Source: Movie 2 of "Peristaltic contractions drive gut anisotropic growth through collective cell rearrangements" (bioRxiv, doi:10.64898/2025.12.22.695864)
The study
The authors use the caeca, a pair of straight gut tubes that protrude from the main tract, to ask how the embryonic gut grows and whether its muscle activity has any part in that growth. They culture gut pieces outside the embryo and film them, with or without drugs or light stimulation.

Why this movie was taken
It belongs to the basic description of gut movement at different ages; a companion movie shows embryonic day 9 (E9). Here the gut is from an E11 embryo (label in frame), with the caeca still connected to the main tract and held in PDMS canals to limit drift. No drug, light stimulation or fluorescent marker is mentioned for this movie; it is a greyscale view from above through a stereomicroscope. It is a single panel; the individual branches are not labelled. Images were acquired every 1 s, and the printed clock runs from 00 min 00 sec to 09 min 57 sec. No scale bar is shown.

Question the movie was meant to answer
Does the gut wall move at E11 and, if so, where, how often and in what pattern?

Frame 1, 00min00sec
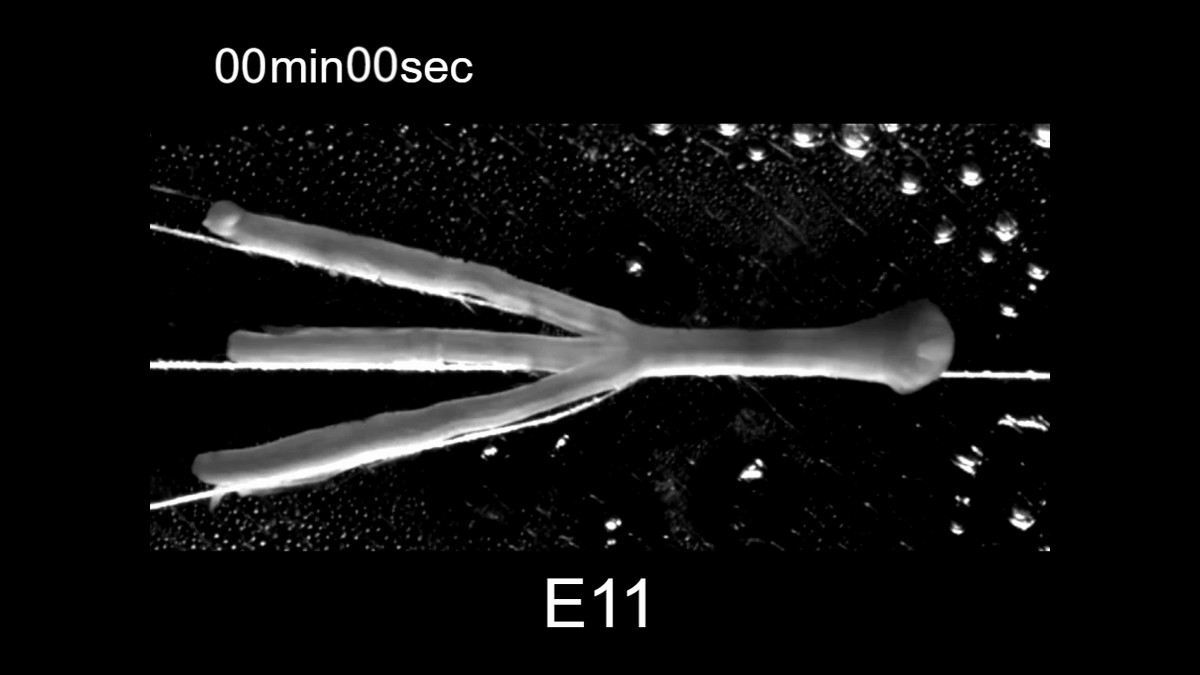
This is the hind part of an E11 chick gut, still one connected piece: three slender tubes converge on a single trunk. From normal anatomy, the two outer tubes are probably the paired caeca, which end blindly, the middle one the cut ileum, and the trunk the hindgut, flaring at its far end probably toward the cloaca.

Each tube is an epithelium around a lumen, wrapped in mesenchyme in which smooth muscle differentiates. In other work on chick gut, the caeca begin to move at E9, when a closed ring of circular muscle appears, and waves up to that age persist when nerve activity is blocked [PMC5319669]. The longitudinal layer is reported to emerge only around E12.5 [PMC12680748]. Enteric neurons have already colonised the gut, and by E12 removing or silencing them shifts where jejunal waves start [PMC8874353], so myogenic rings with some neural influence on their pattern are both possible here.

With no drug or light stimulus mentioned, the recording should test spontaneous activity: which tubes constrict, how often, and whether constrictions travel.

At the start, the tubes lie extended in their canals with fairly even calibre and no deep ring constriction. The outer branches have slightly undulating walls and one has a knob-like tip, but a single frame cannot tell active contraction from resting shape.

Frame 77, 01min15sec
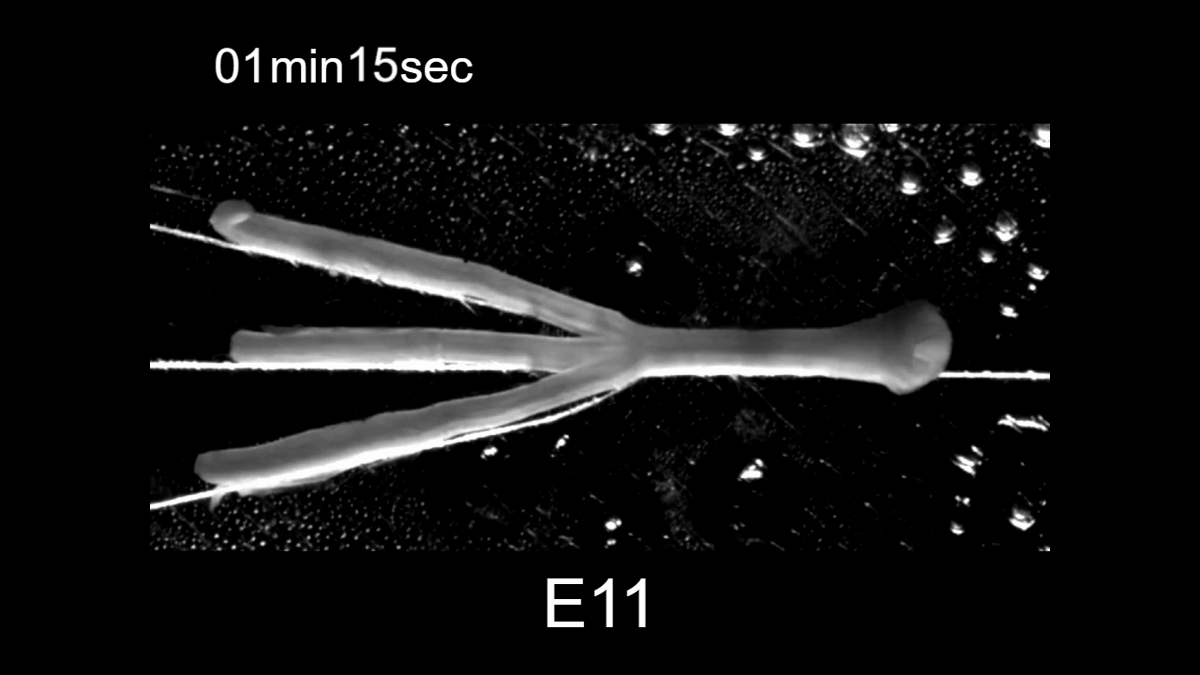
One outer tube, probably a caecum, carries a shallow contraction out to its blind end, and its tip then folds. As the recording starts, a faint pale front with a slight dent already lies in the proximal half of this tube. It moves steadily outward, reaches the neck behind the knob-like end by about 00:38 and nudges the tip slightly out. A second front just behind it fades within about 13 seconds. Circular muscle recruited along the tube, probably through electrical coupling between cells, would explain a front that keeps its direction and pace.

From about 00:45 the knob folds back on itself, most strongly near one minute, and eases slightly by 01:15. Because folding follows the arrival of the front, distal muscle probably contracts more on one side, although elastic recoil of the free end could add to the curl.

The other caecum and the probable ileum only draw in very slightly. The hindgut trunk does not visibly narrow, but its flared end thrusts out and back several times, about every 10 seconds, by a few per cent of the trunk's width, and stops near 00:50. This suggests weak rhythmic contraction in the hindgut or probable cloacal end.

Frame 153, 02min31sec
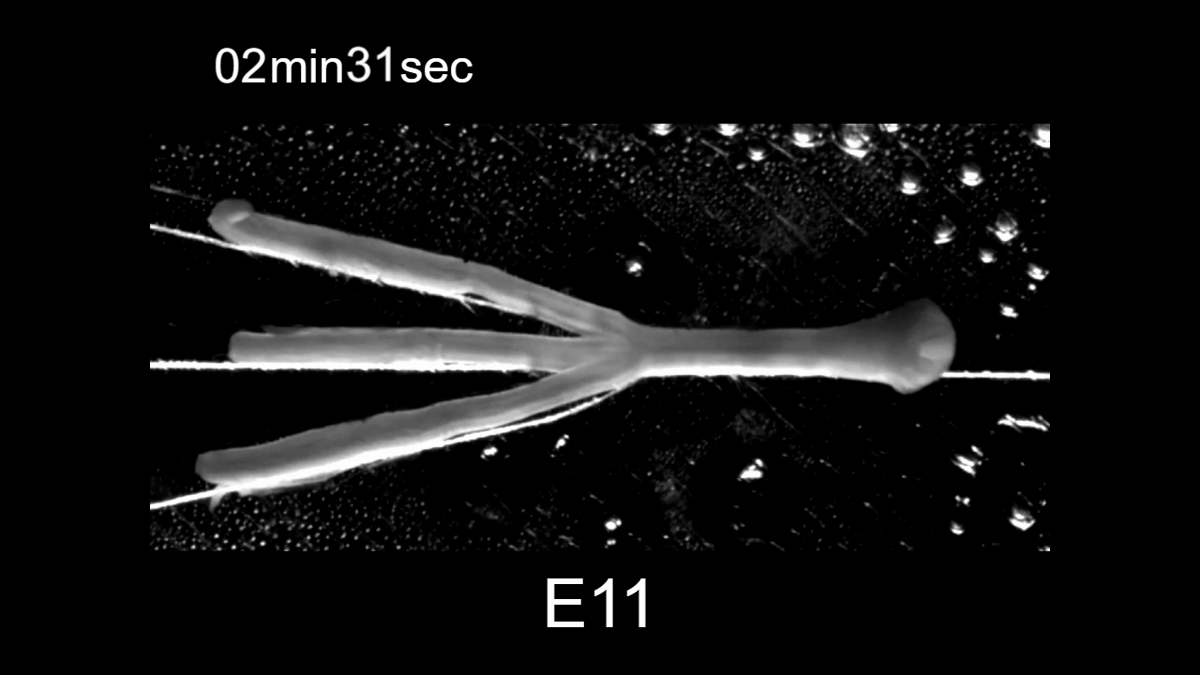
The gut wall now contracts in several branches, and the folded-tip caecum sends waves from both of its ends. From about 01:42 four fronts leave its junction end, some five seconds apart; the first runs past mid-tube, while the second fades in the proximal half. Meanwhile the distal part, after curling more tightly near 01:35, narrows behind the tip, and two fronts travel back from there toward the junction. The second of these converges with the outward front around 02:13, about a third of the way back from the tip, and both stop. Mutual block fits excitation waves meeting refractory muscle; colliding waves annihilate in this way in younger chick gut [PMC5319669]. The scalloped wall is therefore several travelling rings at once. The tip is pushed outward as distal muscle contracts, then draws back, so its posture follows muscle activity. Another front starts at the junction about 02:20.

Around 01:40 the cut end of the middle tube, probably ileum, narrows and pushes outward, then returns close to its earlier shape by 02:18. This fits circular muscle squeezing the tube, which lengthens as it thins.

The hindgut's flared end pulses repeatedly from about 01:25, and faint brightness bands run along the trunk mainly toward the junction, without measurable narrowing.

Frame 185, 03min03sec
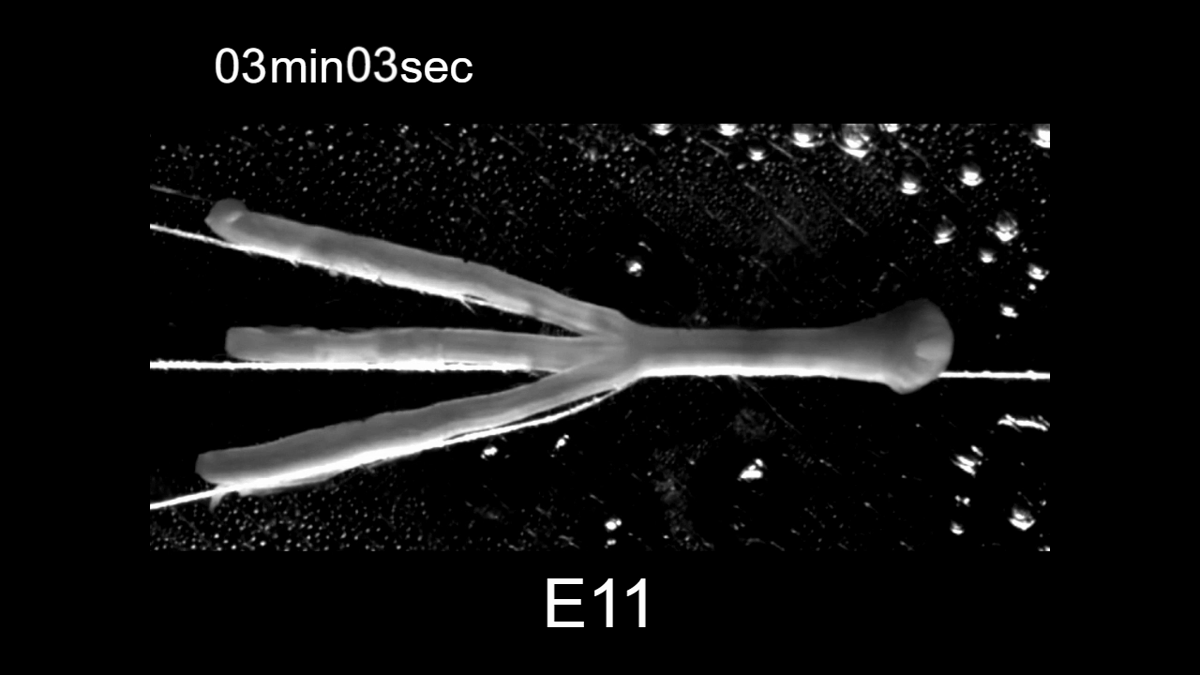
The middle tube, probably ileum, begins a second contraction about 80 seconds after its first. Its wall is quiet until about 02:52. By 02:58 a pale band crosses the tube midway along its free part, and by 03:03 the wall there is indented and the cut end has pushed slightly outward. Circular muscle is probably squeezing this segment, thinning and lengthening it, as at 01:40. The paler tissue probably scatters more light as the wall thickens. Recurrence without a stimulus strengthens the case for spontaneous activity, though two episodes do not set a rhythm.

The caecum with the folded tip carries one continuous travelling constriction. The front that left the junction about 02:20 passes mid-tube near 02:41 and nears the neck behind the tip by 03:03, where the wall narrows and the tip is nudged outward. Its unbroken path and even pace favour spread through coupled muscle cells over separate local contractions. Unlike the preceding front, it meets no wave coming from the tip.

The other caecum changes little. The hindgut shows no clear ring; its flared end still pulses until about 02:45, then gradually draws in.

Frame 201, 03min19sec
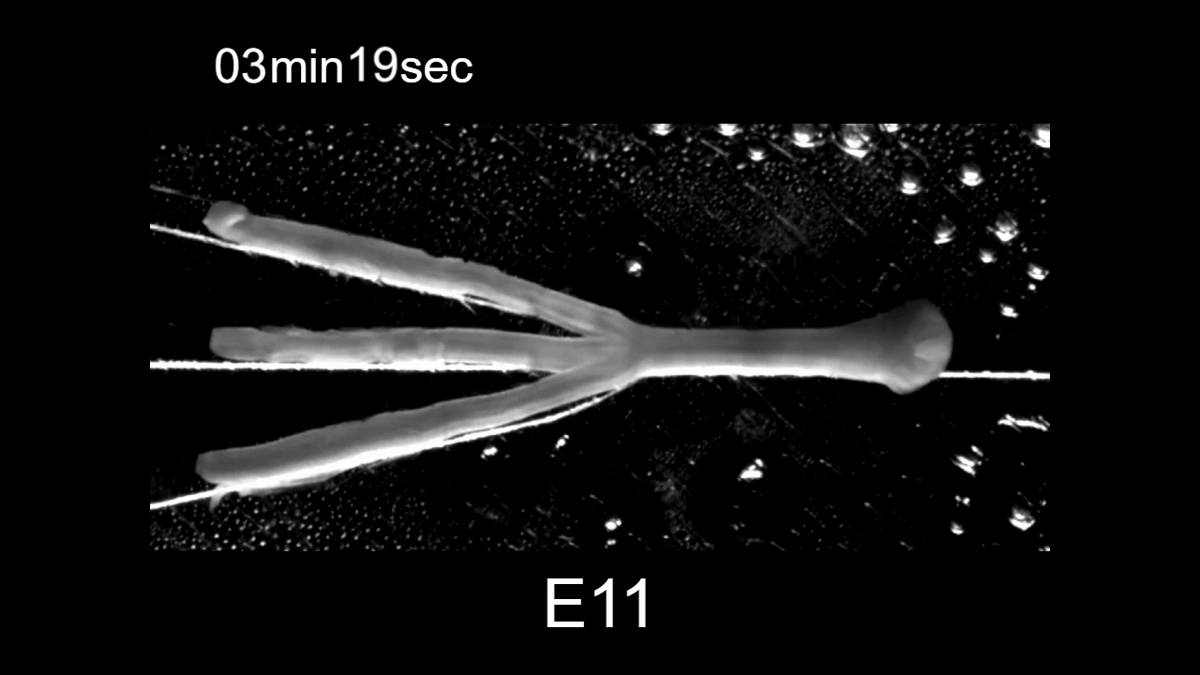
The middle tube, probably ileum, deepens its second contraction and spreads it toward the cut end. The pale, indented zone extends steadily outward, and by 03:19 the wall is pinched just behind the cut end, which has advanced, while the zone's edge on the junction side barely moves. Recruitment of neighbouring circular muscle, probably through electrical coupling between cells, would lengthen the tube as it thins. The strongly unequal spread suggests that conduction is easier toward the cut end than toward the junction at this moment.

The caecum with the folded tip delivers its travelling constriction to the neck behind the tip by about 03:14, sharpening the fold. Behind it, three fronts leave the junction in quick succession from about 03:00, roughly six seconds apart, and the first lies nearly halfway out by 03:19. It follows its predecessor by about 40 seconds. A burst of closely spaced initiations followed by a pause, as at 01:42, suggests a site near the junction that fires in groups rather than as a steady clock. The other caecum and the hindgut show no clear ring.

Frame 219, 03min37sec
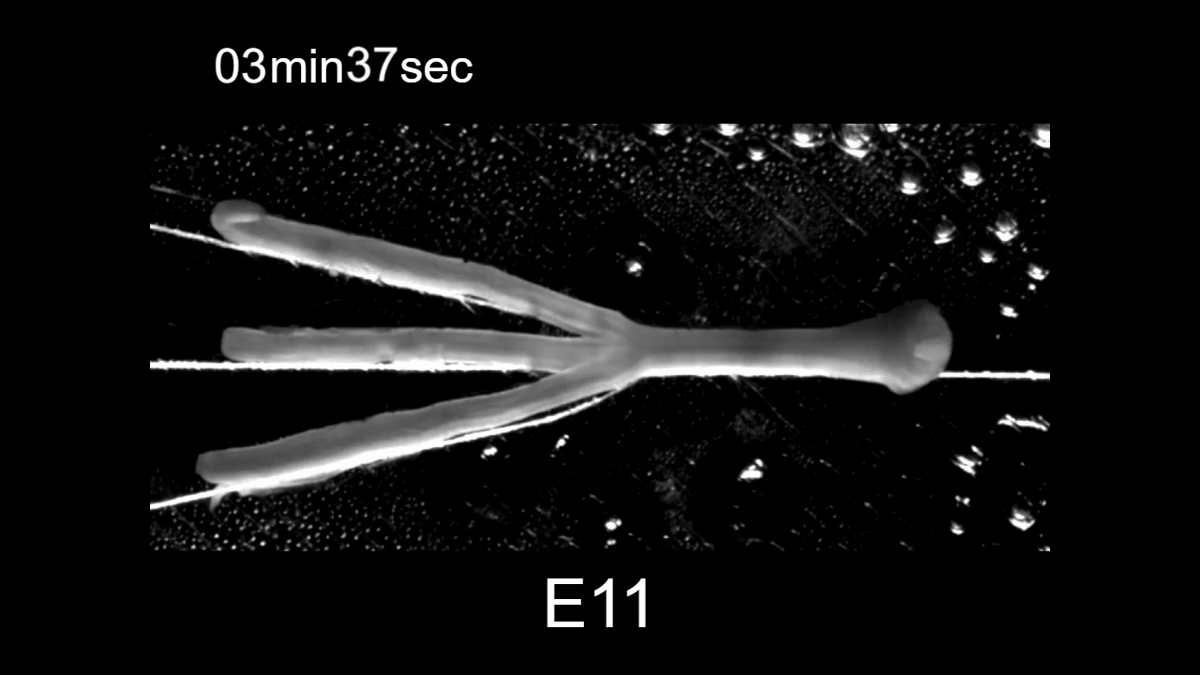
The middle tube, probably ileum, relaxes from its second contraction. Its cut end stays extended until about 03:25, then draws back over roughly ten seconds as the pinch behind it opens and the pale zone fades. As circular muscle lets go, elastic tissue probably restores the wider, shorter shape. The episode lasted about 40 seconds near the cut end, similar to the first. Relaxation is not complete, however: a narrow pale band remains at the edge facing the junction and creeps slowly that way, so muscle there is probably still active. A fainter line closer to the junction stays fixed and has been present from the start, so it is probably structural.

The caecum with the folded tip lets its next travelling front die. The leading constriction moves past mid-tube to about two-thirds or more of the way out by 03:35 and stops there, while a following one fades in the proximal half near 03:28. Propagation can evidently fail partway without any opposing wave. The tip, reached by the previous front, pulls inward and curls back along the tube, probably as distal muscle relaxes unevenly. The other caecum and hindgut show no clear ring.

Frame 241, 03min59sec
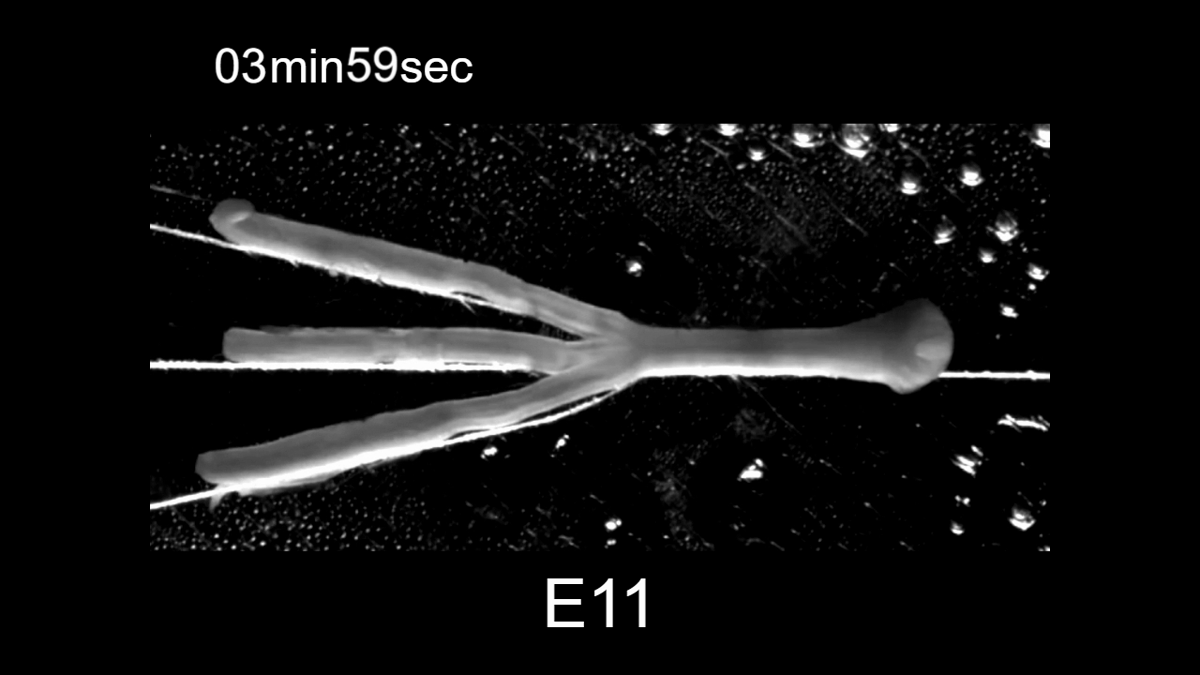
All three branches become active at their junction ends within a few seconds. The base of the probable ileum pales from about 03:42. The caecum with the folded tip starts two fronts at its base at 03:43 and 03:49, and the first forms a shallow step farther out by 03:59. The other caecum, quiet until now, starts two fronts at about 03:47 and 03:53, which run into its proximal half and scallop the wall by 03:59. Near-simultaneous onset suggests a shared trigger around the junction, though coincidence of separate pacemakers cannot be excluded: isolated E12 caeca keep similar wave numbers and directions after separation from the main tract [PMC8874353].

The folded tip uncurls slightly, as it did after earlier fronts.

The probable ileum also keeps a pale mid-segment band. It is the remnant of the second contraction, now widening and creeping toward the junction, and its cut end does not extend.

The hindgut does not narrow, but faint brightness bands run along its wall toward the flared end, which begins to pulse again near 03:53.

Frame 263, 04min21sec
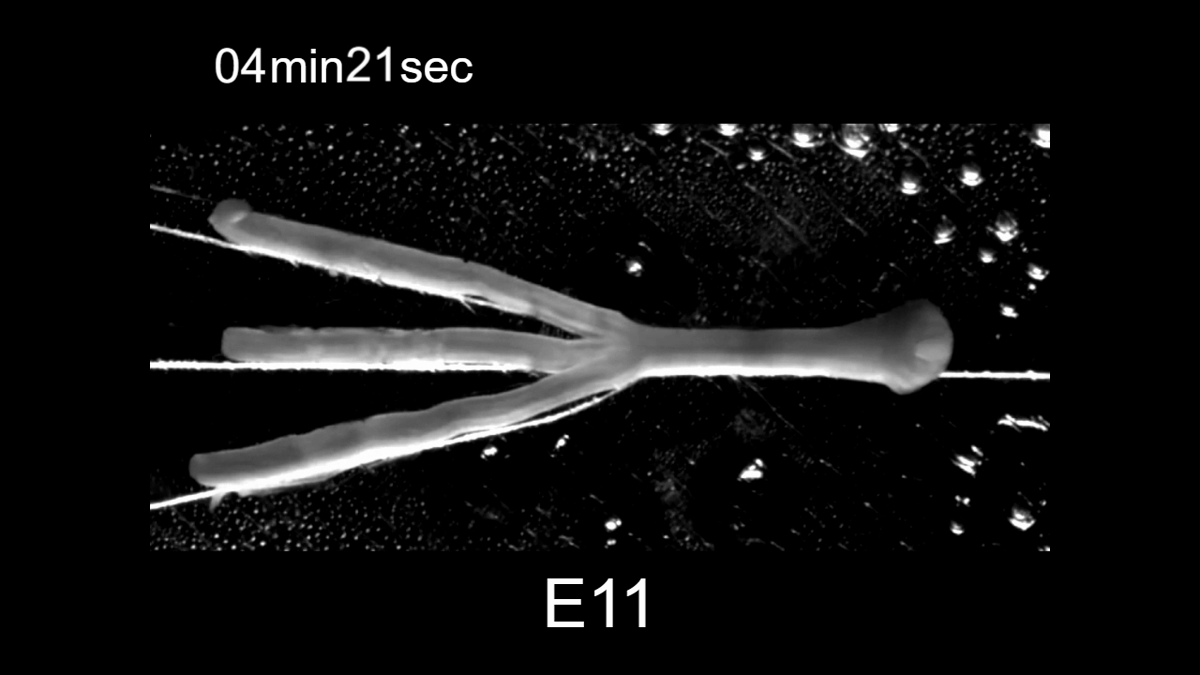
The second caecum drives two constrictions outward, one about ten seconds behind the other. The first crosses mid-tube at about 04:04 and covers roughly a quarter of the tube in the next 18 seconds; the second crosses mid-tube at 04:14. A darker, wider stretch lies between them, and from about 04:14 the tip is pushed outward. Circular muscle recruited cell by cell through electrical coupling, narrowing and lengthening the tube, is the likely cause. That a second wave follows so closely means this muscle probably regains its excitability within about ten seconds. Both caeca are therefore active.

In the caecum with the folded tip, the leading step moves outward past mid-tube by 04:14, then fades about two-thirds of the way out, again without reaching the neck. Another front leaves its base at about 04:07.

The probable ileum shows two separate events. The remnant of its second contraction breaks into patches while its inner edge keeps creeping toward the junction. Near 04:20 a fresh pale patch appears closer to the cut end, probably a third contraction; the end has barely advanced.

The hindgut outline does not narrow, but its flared end thrusts outward at about 04:03 and 04:13.

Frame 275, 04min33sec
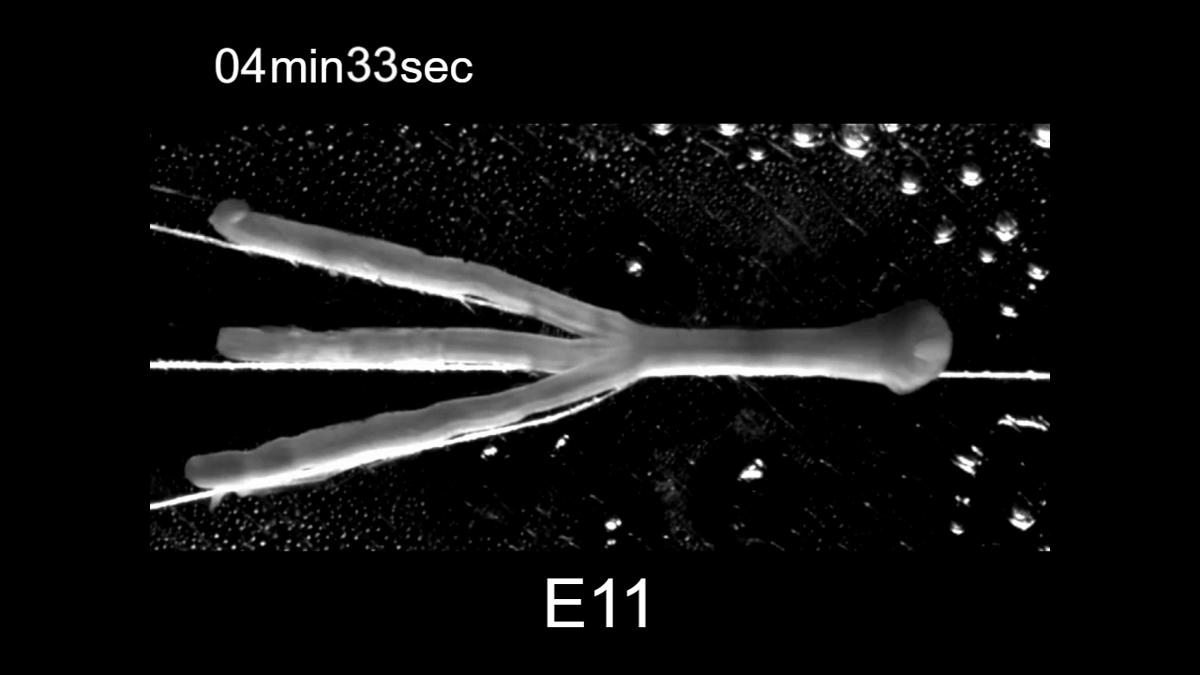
The second caecum carries its first constriction almost to the blind tip, with the second close behind. The leading pale zone moves outward at roughly its earlier pace, and by 04:33 the wall is pinched just behind the tip. A darker, wider stretch separates it from the following front, now well past mid-tube. Circular muscle is thus relaxing between two travelling rings rather than the whole tube staying contracted. At about 04:28 a third front starts at the junction end.

The probable ileum develops its third contraction from the patch that appeared near 04:20. The pale zone spreads both toward the cut end and back toward the junction, the wall dents by 04:33, and the end advances. Spread in two directions marks this as a local origin in the outer part of the tube, different from that of the second contraction, so ileal contractions do not start from one fixed site.

In the caecum with the folded tip, the front that left the base at about 04:07 reaches mid-tube by 04:33. All three branches are thus active together with fronts at different positions. The hindgut shows no clear ring.

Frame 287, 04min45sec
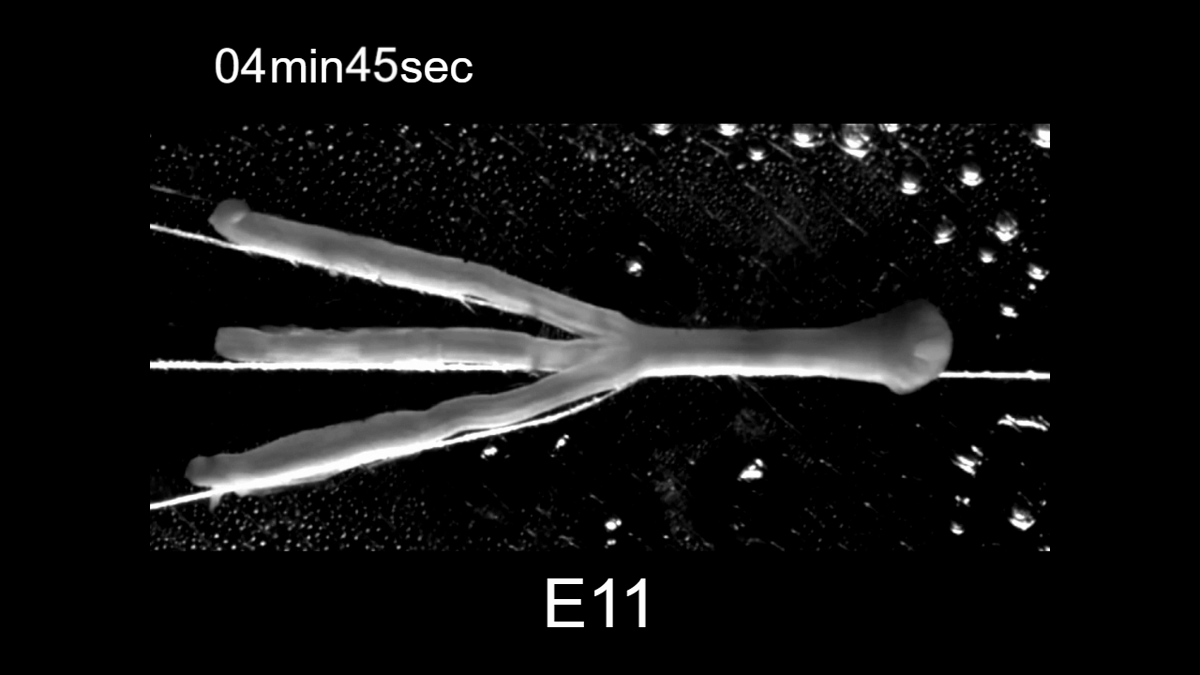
The second caecum finishes two travelling constrictions and brings on a third. The first ring reaches the neck behind the blind end at about 04:37 and the second at about 04:46, squeezing the tip into a small knob, while the wall behind widens and smooths as circular muscle relaxes. The third, begun at the junction end near 04:28, enters the proximal half by 04:37 and deepens by 04:45, with the wall drawing in on both sides, as expected of a ring. It follows the second by about 35 seconds at the same place, so initiation is uneven: a pair ten seconds apart, then a longer pause. Several waves can occupy one tube because proximal muscle recovers before the distal part has been reached.

The probable ileum stays pale and extended near its cut end as its third contraction spreads. A separate narrowing begins at its base near the junction from about 04:39. In the caecum with the folded tip, the front moves a little past mid-tube and dies at about 04:42, without changing the tip. The hindgut still shows no clear ring.

